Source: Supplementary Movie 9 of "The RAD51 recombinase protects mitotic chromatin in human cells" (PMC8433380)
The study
The authors use human cell lines to ask what RAD51, and DNA synthesis that takes place during mitosis, do when cells enter mitosis with incompletely replicated DNA. They film synchronised living cells and measure the time from nuclear envelope breakdown to anaphase onset.

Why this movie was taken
It is the representative cell for one drug combination in a set of U2OS conditions. Cells were synchronised by double thymidine block, released into S phase with low-dose (0.4 µM) aphidicolin, a DNA polymerase inhibitor, held at the G2/M boundary for 12 h with the CDK1 inhibitor RO3306, then released into mitosis in high-dose (2 µM) aphidicolin and filmed. Red is mCherry-histone H2B (chromatin); green is GFP-Lamin B1 (nuclear envelope). Single panel, confocal, one frame every 5 min, printed clock 0 to 130 min. Scale bar 5 µm.

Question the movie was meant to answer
How does a cell treated this way progress through mitosis, and how long does it take?

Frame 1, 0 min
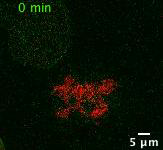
This U2OS cell has just been allowed into mitosis while its genome is probably still incompletely copied. Low-dose aphidicolin slowed its DNA polymerases in S phase, RO3306 held CDK1 off at G2/M, and washing out RO3306 restored CDK1 activity. Normally, CDK1 drives chromosome condensation and phosphorylates lamins so that the nuclear envelope breaks down. Spindle microtubules then capture kinetochores and bring chromosomes to the equator, and the spindle checkpoint blocks anaphase until the kinetochores are attached. In other work on U2OS cells, under-replicated telomeres were copied in mitosis, and 2 µM aphidicolin abolished that synthesis (PMC5882301). High-dose aphidicolin should suppress it here too, so the movie asks whether the cell can still align and separate its chromosomes, and how long that takes.

The envelope seems to have opened only minutes ago. No Lamin B1 rim encloses the H2B-marked chromatin, but dim Lamin B1 still fills the gaps between chromosomes and fades within about 5 µm of them, as if lamin has only begun to disperse. The neighbouring cell, by contrast, has a dim, rounded lamin-positive area, probably an interphase nucleus. The chromatin is condensed into uneven clumps with gaps between them, spread over more than 20 µm with no plate, which fits early prometaphase before congression. The spindle, kinetochores and DNA synthesis are unlabelled, so attachment and replication status can only be inferred.

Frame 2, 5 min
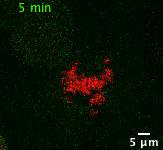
The cell is starting to congress its chromosomes, so a working spindle has probably formed within minutes of envelope breakdown. The scattered H2B clumps have drawn together over 5 min, closing most of the gaps between them, into a denser, irregular band roughly 17-19 µm long. This is probably the beginning of a metaphase plate. Microtubules capturing kinetochores, with motors such as CENP-E carrying chromosomes toward the equator, would explain gathering this fast, although cell rotation or a focal shift could add to the apparent change.

Alignment is incomplete: chromatin projects from both ends of the band, and separate clumps lie on either side, some about 10 µm away. These may be chromosomes still near the poles or poorly attached, which would be expected to keep the spindle checkpoint active. Lagging chromosomes are also normal this early, so they cannot yet be blamed on under-replicated DNA.

The cell is also finishing nuclear disassembly. The Lamin B1 signal on and between the chromosomes has dropped sharply and a weaker haze reaches farther into the cytoplasm, as expected when phosphorylated lamins spread out under sustained CDK1 activity.

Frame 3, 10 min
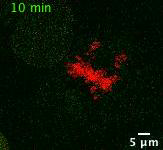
The cell is packing most of its chromosomes into a recognisable metaphase plate, while a minority remain off the equator. The main H2B mass has become a brighter, narrower bar, about 5-6 µm thick compared with 7-8 µm before, which suggests most kinetochores are now under balanced pull from both poles. The bar has also tilted by roughly 20-25°, probably because the spindle rotated. The large clump that sat beside the band is no longer separate at that size and may have joined the plate, leaving smaller pieces there.

On the opposite side, two clumps now lie about 11-12 µm from the plate's midline, with a chromatin-poor gap between. They could be chromosomes held near one pole, with that half-spindle occupying the gap, although focus or rotation may exaggerate their separation. If their kinetochores are unattached, they should keep the checkpoint on and delay anaphase. At 10 min this could still be ordinary late congression, so a drug effect is not yet demonstrated.

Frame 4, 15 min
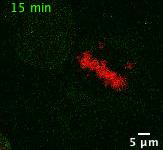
The cell has brought nearly all of its visible chromosomes to the equator, taking it from prometaphase to near-metaphase. The H2B bar has lost most of its ragged side projections and is now cleaner and slightly thinner, roughly 5 µm across and over 20 µm long. The clumps beside its lower flank have gone except for one small speck, so they have probably joined the plate. The plate has also shifted by about 5 µm and turned about 10° further, consistent with spindle or whole-cell movement.

The two groups on the far side have shrunk to faint remnants about 9 µm from the plate's midline, compared with about 12 µm before. Some of these chromosomes have probably congressed, although others may have left the focal plane. Even one unattached kinetochore can sustain the checkpoint, which fits the absence of anaphase. Alignment this fast suggests that the spindle works despite the drug; whether replication defects impair later alignment or separation is still open.

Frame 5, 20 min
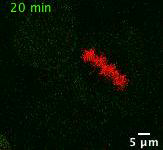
The cell has now brought all of its visible chromosomes to the equator and looks to be in metaphase, about 20 min after the movie began with the envelope already open. The two faint H2B groups on the far side and the small speck on the near flank are gone, leaving one continuous plate, still over 20 µm long and roughly 5 µm thick. The last chromosomes probably gained microtubule attachments to both poles and congressed, although a few could lie outside the confocal plane.

The sister chromatids have not separated and no Lamin B1 rim has formed, so the cell has not entered anaphase. In other human cells, the checkpoint switches off once the last kinetochore attaches, and anaphase usually follows within tens of minutes. Congression was not obviously slow here, so any delay caused by unreplicated DNA would have to appear from now on, as a prolonged metaphase or loss of alignment.

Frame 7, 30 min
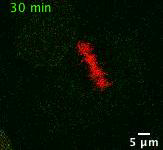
The cell is holding its chromosomes in metaphase and has not begun anaphase, 10 min after all visible chromosomes reached the equator. The H2B plate remains a single bar, still over 20 µm long and about 5 µm thick, with no split into sister masses and no Lamin B1 rim. Sister cohesion and CDK1 activity therefore probably persist.

The plate barely moved in the first 5 min, then turned about 20-25° and shifted roughly 5 µm in the next 5 min. The whole plate turned together, so the spindle probably rotated as a unit. In other human cells, cortical dynein pulling on astral microtubules does this, though movement of the whole cell could contribute.

Short chromatin projections now roughen the plate's flanks, but they are too small to show that alignment is being lost. A 10 min metaphase is still ordinary, so this hold does not yet indicate a delay from unreplicated DNA; some kinetochores could still be keeping the checkpoint on unseen.

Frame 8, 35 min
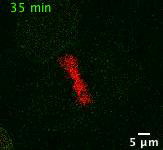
The cell is still holding metaphase, now 15 min after all visible chromosomes reached the equator. The H2B plate remains one bar about 23 µm long, with no parallel sister masses and no Lamin B1 rim, so cohesin probably still joins the sisters and CDK1 is still active.

The plate has travelled about 9 µm in 5 min with almost no further rotation, mostly at right angles to its own length and so along the presumed spindle axis. The neighbouring nucleus stayed put, which argues against stage drift. Cortical pulling on one side may have displaced the spindle, or the rounded cell may have moved; without a cell outline these cannot be separated.

The plate is also less even, pinched near its middle and broader and dimmer at its ends. Chromosomes there may be less tightly aligned, but tilt or focus could produce the same look. The hold is not yet long enough to show a delay.

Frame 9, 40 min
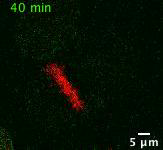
The cell is still holding metaphase, 20 min after visible alignment and at least 40 min after its envelope opened. The H2B plate remains one bar about 21-23 µm long, with no separated sister masses and no Lamin B1 rim, so there is still no sign of anaphase or mitotic exit.

The pinch near the plate's middle has filled in and its broad ends have narrowed. The unevenness at 35 min was therefore probably a tilt or focus effect, or minor chromosome movement, rather than misalignment that had set in for good.

The plate has turned about 10-15° more and moved another 5-6 µm, again mainly across its own length. Staying intact through this movement suggests that kinetochore attachments remain balanced while the spindle or cell shifts. The vehicle-treated U2OS cell of this study, synchronised in the same way but without aphidicolin, had separated its sisters by about 30 min after envelope breakdown. This cell is now past that point, a first hint of a delay, although cells vary and the comparison is with a single cell.

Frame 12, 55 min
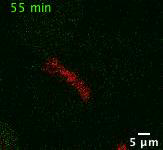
The cell is still arrested before anaphase, 35 min after visible alignment and at least 55 min after envelope breakdown. H2B still marks one connected plate about 22-24 µm long, with no parting sister masses and no Lamin B1 rim. The study's vehicle-treated cell took about 30 min from breakdown to anaphase, so this hold already looks prolonged, as expected if the checkpoint is still holding back the anaphase-promoting complex.

The plate is losing its straight, even form. One end has broadened to about 7-8 µm and stayed broad from 45 min on, so I was too quick at 40 min to treat such unevenness as passing. By 55 min the plate is also bent, after turning about 15-20° in the last 5 min. Uneven spindle forces or loosening alignment at that end could explain this, though a plate tilted out of focus could look similar. Cohesion fatigue, in which spindle tension pulls sisters apart, would be early: HeLa cells delayed by a CENP-E inhibitor scattered their chromosomes on average 164 min after breakdown (PMC3149067). The fading H2B signal probably reflects bleaching or focus, since the chromatin remains compact.

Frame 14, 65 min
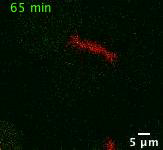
The cell is still held before anaphase, now 45 min after visible alignment and at least 65 min after envelope breakdown. Its H2B plate remains a single connected bar about 20-22 µm long, with no sister masses parting and no Lamin B1 rim, so cohesin and CDK1 activity are probably still in place.

The plate travelled about 12 µm in the first 5 min, across its own length, then only about 4 µm, turning roughly 20° in all. The lamin-positive neighbours moved no more than about 2 µm, so the spindle or the whole rounded cell moved. The plate was arched toward its direction of travel and then partly straightened as it slowed, which hints that its ends lagged behind, although tilt could also explain this.

The broad end has narrowed to about 5 µm, so the unevenness at 55 min has not progressed to a loss of alignment. The cell is keeping its plate together during a hold that looks increasingly long, consistent with a sustained checkpoint, but the cause remains unseen.

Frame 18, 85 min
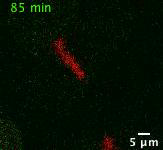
The cell is still held before anaphase at 85 min, 65 min after visible alignment, so most of its mitosis has now been spent waiting with chromosomes already at the equator. That is well over twice the roughly 30 min from breakdown to anaphase in this study's vehicle-treated cell, so a real delay is likely. The H2B plate remains one bar about 19-20 µm long, with no parting sister masses and no Lamin B1 rim, so the hold has neither resolved nor ended in mitotic slippage.

If the checkpoint is responsible, a few kinetochores must still be signalling, perhaps because incompletely copied DNA disturbs centromeres or chromosome structure. Synchronisation and filming alone are weaker explanations, because the vehicle-treated cell went through both and divided promptly.

The spindle, or the whole cell, remains mobile: the plate turned about 30° overall, then moved some 10 µm across its length in the last 5 min while its neighbours stayed nearly still. One end stays dimmer and slightly splayed, so the narrowing I noted at 65 min was incomplete, but no lasting scattering of chromosomes follows.

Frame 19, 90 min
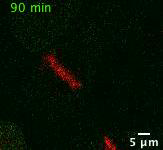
The cell is still held before anaphase, now 70 min after visible alignment and at least 90 min after its envelope opened. The H2B plate remains one connected bar about 18-20 µm long, with no parting sister masses and no Lamin B1 rim, so sister cohesion and CDK1 activity probably persist.

The plate has moved another 6 µm or so, mainly across its own length, and turned by less than 10°, while the lamin-positive neighbours barely shifted. The spindle or rounded cell is therefore still mobile, and the plate withstands that movement, which suggests that most kinetochores keep balanced attachments.

Very faint H2B signal now lies beside the splayed end, a few µm off the plate. It could be a chromosome slipping out of alignment, which would help sustain the checkpoint, but it is close to background and could equally be out-of-focus chromatin. Only its persistence would make it evidence of lost alignment.

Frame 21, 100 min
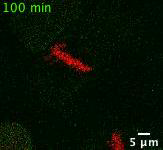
The cell is still held before anaphase, 80 min after visible alignment and at least 100 min after its envelope opened, but one end of its plate looks less well aligned. The main H2B bar remains single and about 18-20 µm long, with no parting sister masses and no Lamin B1 rim.

The faint chromatin beside the splayed end is still there on that flank, now about 3-4 µm off the plate, so a slipping chromosome is more likely than it was at 90 min. A larger clump also curls off the opposite flank of that end. Chromosomes there may be losing balanced attachment, through partial cohesion fatigue or damaged centromeres, and could keep the checkpoint on. Two cautions apply: the plate turned about 10-15° in the last 5 min, so tilt remains possible, and its H2B and the neighbours' lamin signal all brightened together, so a better focal plane may be showing chromatin that was already there.

The plate moved about 6 µm, mainly across its length. Two neighbours shifted by roughly 3 µm, but in a different direction, and the nearest nucleus by less than 1 µm, so most of this is spindle or cell motion rather than field drift.

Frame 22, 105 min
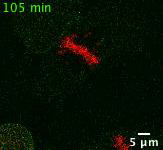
The cell is still held before anaphase, 85 min after visible alignment and at least 105 min after its envelope opened, and chromosomes seem to be off a plate that is otherwise intact. The main H2B bar stays single, about 17-18 µm long, with no parting sister masses and no Lamin B1 rim.

The chromatin beside the splayed end is visible again and clearer, and it has moved with the plate, which strengthens the case for a misaligned chromosome. On the opposite side, two faint but distinct H2B patches lie about 7 µm from the midline; only fainter hints were there at 100 min. They may be chromosomes drifting toward a pole. The neighbouring nuclei have brightened as well, so improving focus may also have brought them into view. The bar is wavier, and its formerly tapered end is blunter. Uneven forces or partial cohesion fatigue could cause this. In HeLa cells, perturbed replication weakens sister cohesion (PMC5732777), so fatigue might come early here, and lost alignment is as likely a result of the long arrest as its original cause.

The plate moved about 5-6 µm, mainly across its length, while neighbours shifted by less than 2 µm, so this is mostly spindle or cell movement.

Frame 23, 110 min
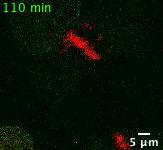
The cell is still held before anaphase, 90 min after visible alignment and at least 110 min after its envelope opened, and the evidence that chromosomes lie off the plate is now stronger. The two H2B patches on one side are clearer, and they kept their 7-8 µm distance from the midline while the plate moved 2-3 µm. Travelling with the plate suggests that they belong to this spindle, perhaps as chromosomes held near one pole, rather than being background. They lie on the same flank as the two groups that lagged at 10-15 min. They could therefore be newly slipped chromosomes, or poorly attached ones that have been outside the focal plane since then. Either way, their kinetochores could keep the checkpoint on.

On the opposite flank, the splayed end trails more diffuse chromatin about 6 µm from the midline, so chromatin now lies off the plate toward both poles. This is not a separating pair of sister sets: the pieces are small and leave a single bar about 16-18 µm long with no Lamin B1 rim. That bar is straighter than at 105 min, so its waviness was temporary. This looks like partial loss of alignment with most attachments intact; cohesion fatigue and replication damage both remain possible causes.

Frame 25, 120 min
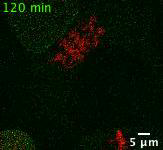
The cell's metaphase plate has come apart along the spindle, 100 min after alignment and at least 120 min after its envelope opened, in what looks like the start of a disordered anaphase. The change began by 115 min: the plate shortened to about 15 µm and thickened at its formerly neat end, while chromatin stood about 8-10 µm off the midline on both sides. Within the next 5 min, the whole bar broke into dimmer, uneven clumps.

These clumps stretch about 25 µm, mostly across the former plate and so along the presumed spindle axis, and they stay centred on where it lay. Chromatin spreading toward both poles at once, after some 95 min of a stable plate, fits separase cutting cohesin throughout the genome. Cohesion fatigue instead separates only some sisters at a time, and such cells stay in mitosis (PMC3149067). It may still explain the few pieces that left the plate first, but it fits this sudden collapse less well.

The sisters are not yet parting cleanly: chromatin still fills the space between the poles, as it might if many chromatids lag or remain joined where DNA is unreplicated. There are no two distinct sister masses and no Lamin B1 rim, so anaphase is probable rather than proven. A plate turned face-on could add to the broadening, but hardly explains the clumps so far out.

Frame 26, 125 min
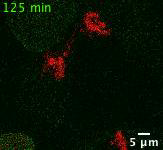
The cell has now clearly divided its chromosomes in anaphase, about 105 min after visible alignment, but its sister genomes are not separating cleanly. The clumps have resolved into two compact H2B masses about 23-24 µm apart, along the axis on which they were spreading at 120 min. Onset at around 115-120 min makes this a mitosis of about two hours from envelope breakdown. The anaphase-promoting complex has presumably been activated, letting separase cut cohesin and the spindle elongate.

A thin, beaded strand of chromatin spans the gap, with a thicker lump near one mass. It looks like an anaphase bridge, possibly sisters still joined where replication was unfinished and mitotic synthesis was blocked. Fused or entangled chromosomes, or a lagging chromosome, could look similar. No Lamin B1 rim has formed, so nuclear envelope reassembly is not yet visible.

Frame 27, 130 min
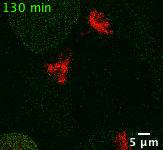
The cell has moved into late anaphase and no longer shows the chromatin strand that linked its sister genomes. The two H2B masses are about 26 µm apart, only some 2 µm more than at 125 min, so most of the separation is over and spindle elongation is probably slowing.

The beaded strand no longer spans the gap. A spur on one mass points toward its sister, where the lump lay, and a faint speck remains beside the other, so the joined or lagging chromatin was probably resolved or broken and drawn in toward each mass. It could also have thinned or left focus, and histone-free ultrafine bridges would be invisible with H2B.

Both masses are compact but irregular, with no clear Lamin B1 rim, so nuclear reassembly and cytokinesis remain unseen. In this study's vehicle-treated cell, Lamin B1 returned 5-10 min after the sister masses appeared, so its absence here is not yet abnormal. This cell aligned quickly, waited roughly 95-100 min, then divided imperfectly. Its two hours from breakdown to anaphase compare with about 30 min in the vehicle-treated cell and about 80 min in each of the cells given only one of the two aphidicolin treatments. That fits unfinished replication delaying anaphase, but single cells cannot prove the cause.

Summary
CDK1 activity opens the nuclear envelope and condenses the chromosomes, the spindle aligns them, and the checkpoint delays anaphase until kinetochores are attached. In this cell the envelope had just opened at 0 min: H2B-marked chromosomes were scattered without a Lamin B1 rim, and lamin still lay between them before dispersing by 5-10 min. The chromosomes gathered within 5-10 min and formed a complete visible plate by 20 min, so the spindle probably worked despite the drugs. The plate then persisted until about 115 min, shifting and turning as one body, probably under a sustained checkpoint. Small pieces of chromatin were seen off the plate, doubtfully from 90 min and clearly on both flanks by 110 min. The plate thickened at 115 min and broke up toward both poles by 120 min, probably the start of a disordered anaphase. Two sister masses were distinct at 125 min, joined by a chromatin strand that was no longer visible as a continuous bridge at 130 min. No Lamin B1 rim re-formed before filming ended, so mitotic exit was not seen.

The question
The movie answers clearly for this one cell: early alignment was quick, metaphase lasted about 95-100 min, and anaphase began at roughly 115-120 min and was imperfect. The 0, 20, 65, 105 and 130 min frames show this course, with 115-125 min bracketing onset. Breakdown itself was not filmed, but the lamin still around the chromosomes suggests that it came only minutes before.

The study's other cells give a scale. From breakdown to anaphase, a vehicle-treated U2OS cell took about 30 min, a cell given aphidicolin only in S phase about 80 min, and a cell given it only in mitosis about 80 min, part of that in slow congression. The doubly treated cell is the slowest of the four, and a second cell at the edge of this field also kept condensed chromatin from 50 min to the end without visibly dividing. Because the vehicle-treated cell was synchronised and filmed in the same way, those steps alone are a poor explanation, but one cell per condition cannot measure the effect. RO3306 itself can impair DNA synthesis (PMC9226383), so the G2 hold may have added to the under-replication. Unfinished replication, mitotic DNA synthesis, checkpoint signalling and RAD51 were not visualised, so the cause is unproven.

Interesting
First, off-plate chromatin became clear only late in the hold, at 105-110 min. Lost alignment may therefore be a result of the delay: in HeLa cells perturbed replication weakens sister cohesion (PMC5732777), so cohesion fatigue could come early. However, plate and neighbours dimmed together after 40 min and brightened again by 100-110 min, and two pieces lay on the flank where chromosomes lagged at 10-15 min. They could have been misaligned but out of focus for longer and helped cause the delay. Confidence is moderate that they are real, low on when they left. Full-volume imaging with centromere and Mad2 labels would decide.

Second, the strand at 125 min was no longer continuous by 130 min, leaving a spur and a speck. Sisters may have been joined at unreplicated DNA, then pulled apart or broken. I am fairly sure of the strand, but not of its cause or fate. PICH and FANCD2 imaging, then 53BP1 bodies and micronuclei in the daughters, would help.

Third, the plate repeatedly turned and moved, often across its own length, by up to about 12 µm in 5 min, while the nearest nuclei moved far less. Unbalanced cortical pulling could do this, although movement of the whole cell could too. I am confident of the motion but not of its source. Membrane and tubulin markers, with cortical dynein or LGN depletion, would separate the two.

